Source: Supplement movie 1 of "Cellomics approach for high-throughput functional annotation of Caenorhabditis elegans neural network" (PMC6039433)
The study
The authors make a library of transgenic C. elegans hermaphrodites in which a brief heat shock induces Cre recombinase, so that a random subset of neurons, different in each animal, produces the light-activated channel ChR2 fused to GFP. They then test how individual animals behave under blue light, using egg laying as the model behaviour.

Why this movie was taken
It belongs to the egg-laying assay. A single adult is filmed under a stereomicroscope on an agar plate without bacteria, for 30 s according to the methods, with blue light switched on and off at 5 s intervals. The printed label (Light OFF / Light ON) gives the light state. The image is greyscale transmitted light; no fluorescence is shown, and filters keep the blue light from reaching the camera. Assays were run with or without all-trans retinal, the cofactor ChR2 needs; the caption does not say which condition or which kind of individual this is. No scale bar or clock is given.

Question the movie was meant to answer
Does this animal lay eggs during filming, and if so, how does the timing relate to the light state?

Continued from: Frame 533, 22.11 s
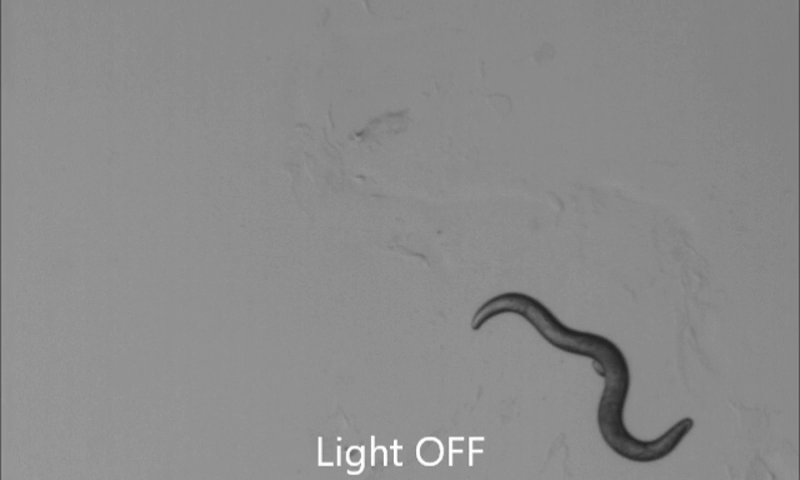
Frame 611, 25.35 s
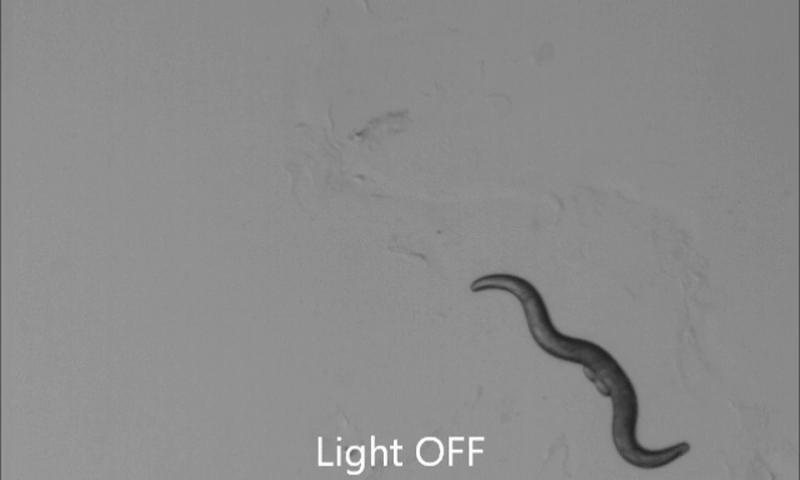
The egg-laying circuit fires a second time. A new egg juts end-on from the ventral mid-body at 24.51 s, where one twelfth of a second earlier there was none, just tailward of the first and half a body length behind the head tip. Over the next half second it swings down to lie along the flank. This sudden exit marks a vulval muscle contraction rather than an older egg being uncovered. The old egg hardly moves, and by 25.35 s the two lie end to end.

The worm has been almost motionless since about 22.1 s, the head mostly just loosening its ventral curl. About half a second after release, from roughly 25.0 s, the head moves ahead and the tail is drawn in slightly, suggesting a return to forward drive. Both eggs have thus emerged during slow locomotion, which partly revives the proposed link through VC neurons. However, this pause began more than 2 s before release, earlier than the roughly 1 s known from other work (PMC5142809), and slowing without laying also occurred.

Both eggs were laid in the dark, but this one came about 3.6 s after light-off, against about 0.3 s before. Such variable delays give no tight coupling to offset; slow neuromodulation or spontaneous laying both remain possible.

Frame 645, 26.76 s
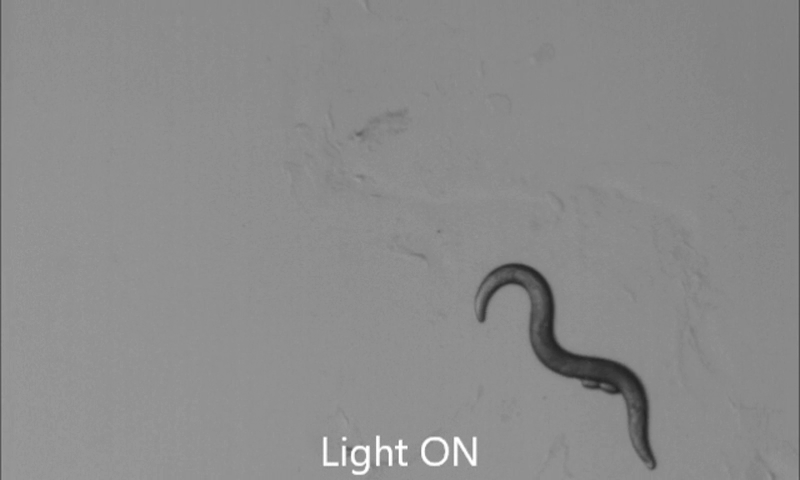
The forward circuit has taken over from the reversal, confirming the return suggested last time, and it did so before the third light pulse, which begins at about 26.05 s. While still dark, the tail lets go of its dorsal hook and swings in behind the trunk, probably as B-class motor neurons regain control. Progress slows around 26.05–26.30 s. The head then curls strongly to the ventral side by 26.76 s, starting a new half-wave at the front. Similar pauses and curls occurred in the dark, so neither indicates ChR2 drive.

Overall, the trunk advances by roughly a tenth of its length. Both eggs stay almost fixed on the agar, turning slightly with the flank, and now lie just behind mid-body as the vulva moves ahead of them. The second egg, like the first, is therefore already free of the vulva.

Less than a second into the light, the vulval muscles have expelled nothing more: the count is two, both first seen in darkness.

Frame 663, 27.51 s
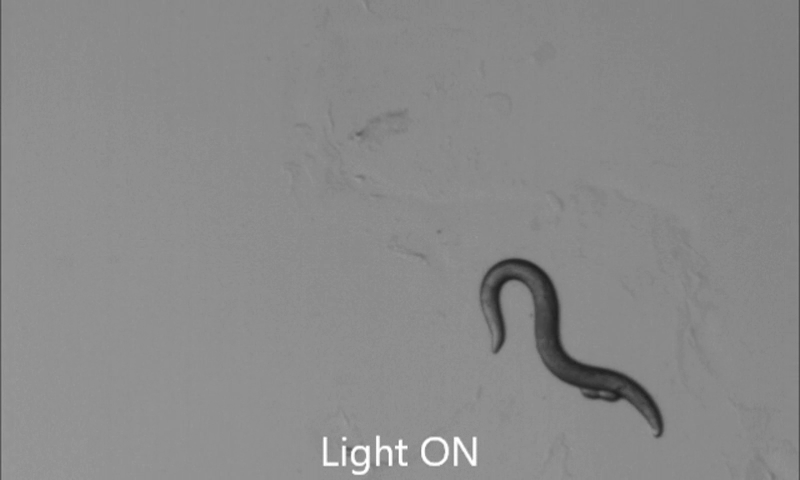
The forward circuit gains speed under the light, and the head's ventral curl is passed back as a full body bend. The trunk slides at about a tenth of a body length per second until about 27.0 s, then somewhat faster, so that it advances by roughly a tenth of its length in all and the tail is drawn in. Ventral muscle keeps the head turning tightly until about 27.26 s, which leaves the neck in a deep hairpin as the head extends through it. By 27.51 s the nose begins to tip dorsally, probably as dorsal head muscle starts the next half-wave. The tail follows along the loosening ventral bend, with only its tip hooking ventrally. This orderly head-to-tail sequence fits B-class drive, with no body-wide contraction to suggest strong ChR2 activation of motor neurons.

Both eggs shift only slightly with the flank and now lie beside the rear third, so the vulval region has moved clear of them. A tiny speck near the ventral mid-body is far too small to be an egg. About 1.5 s into the pulse, the count stays at two.

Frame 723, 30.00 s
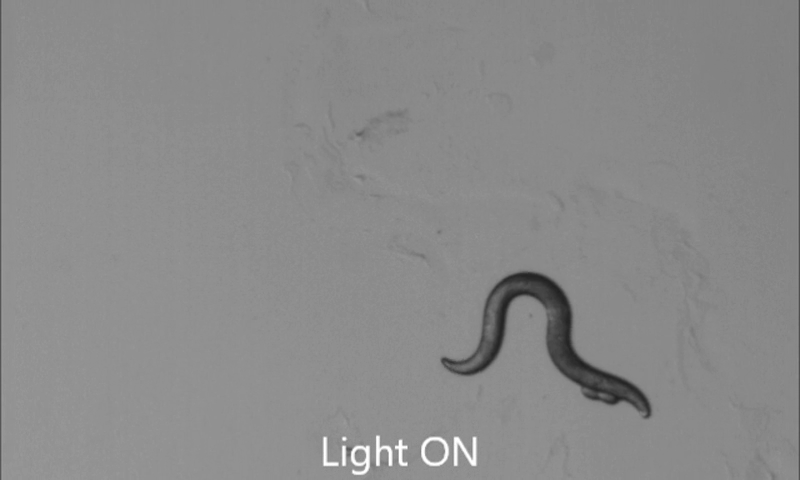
The forward circuit slows to a creep under the third light pulse while the head keeps steering. The body advances by only about one-twelfth of its length over 2.5 s, much slower than in the preceding burst. The head first extends a little, then from about 28.3 s its tip turns dorsally, and the turn deepens into a hook by 30.00 s as the ventral hairpin behind it opens. Dorsal head muscle is probably contracting while ventral muscle relaxes, starting the next half-wave.

Both eggs stay fixed on the agar beside the rear third. A faint pale band crosses mid-body, perhaps at the vulva, and no third egg appears on the clear ventral flank there. This further slowing without release again weakens the VC explanation.

About 4 s into this pulse, the total is two eggs, both first seen in darkness and none during light. In other work, animals with ChR2 in HSN and supplied with retinal lay within a few seconds of blue light (PMC6363226), so silence during three pulses argues against strong, direct drive of the egg-laying circuit. Two events cannot exclude weaker or delayed modulation. Retinal condition and ChR2-bearing cells remain unknown.

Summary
In *C. elegans*, vulval muscles expel eggs from the uterus, with HSN and VC neurons known to control them. Separate motor circuits drive crawling. In the dark, the animal crawls in what is probably a reversal, which continues through light onset (about 5.2 s) until about 7.5 s. It moves forward by 8.43 s and slows from about 9.7 s. Light goes off at about 10.4 s, and the first egg is expelled from mid-body at 10.72–10.80 s. The moving flank drags this egg a little, then leaves it on the agar. During the second pulse (about 15.6 to 20.8 s), forward crawling is interrupted by two reversals, and the second outlasts the light by about a second. After a near-pause from about 22.1 s, a second egg is expelled at 24.43–24.51 s, again in the dark. Forward crawling resumes at about 25.0 s, before the third pulse (from about 26.05 s). No third egg is visible by 30.00 s.

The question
The animal lays eggs: two become visible, both with the label reading light off. None is present at 0.00 or 6.07 s. The first is out at 10.80 s, about 0.3 s after light-off and 5.5 s after light-on, and is still the only one at 21.27 s. The second is out at 24.51 s, about 3.6 s after light-off. Both remain at 30.00 s. The movie therefore answers clearly whether eggs are laid and under which label; small changes in background brightness do not follow the label, so the image itself cannot confirm the lamp state. It only partly answers how light relates to laying. Rapid release at light onset is not supported, whereas HSN-driven laying by ChR2 takes only a few seconds in other work (PMC6363226). HSN activity usually peaks about 2 s before an egg (PMC5142809), which would put the trigger of the first egg within the light and that of the second in the dark. With darkness filling about half the movie, two dark events could easily be chance. Delayed activation or release from inhibition remains possible.

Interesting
1. Two eggs emerge about 13.7 s apart without food, which normally suppresses laying. Eggs within a natural active phase are typically about 20 s apart (PMC2887794), so the animal may be in such a phase, or light may have raised vulval excitability over many seconds. The interval is well supported; the cause is not. Longer recordings, with and without light and retinal, would compare these.

2. Both releases coincide with slow crawling, as expected if VC neurons slow locomotion during laying. The first slowing starts about 1 s before the egg and before light-off, matching the known timing (PMC5142809), but the second starts over 2 s early. My confidence is low, because similar slowing occurs without eggs near 14.79 and 30.00 s. Imaging calcium in the VC neurons and vulval muscles while tracking speed, then silencing VC, would test it.

3. Crawling direction switches repeatedly, and the reversal begun late in the second pulse survives light-off. This could be local search off food, LITE-1 blue-light avoidance or ChR2 drive, sustained by the AVA circuit. The switches are reasonably clear, given the probable head assignment; the cause is open. *lite-1* mutants, no-retinal controls and AVA imaging would help.

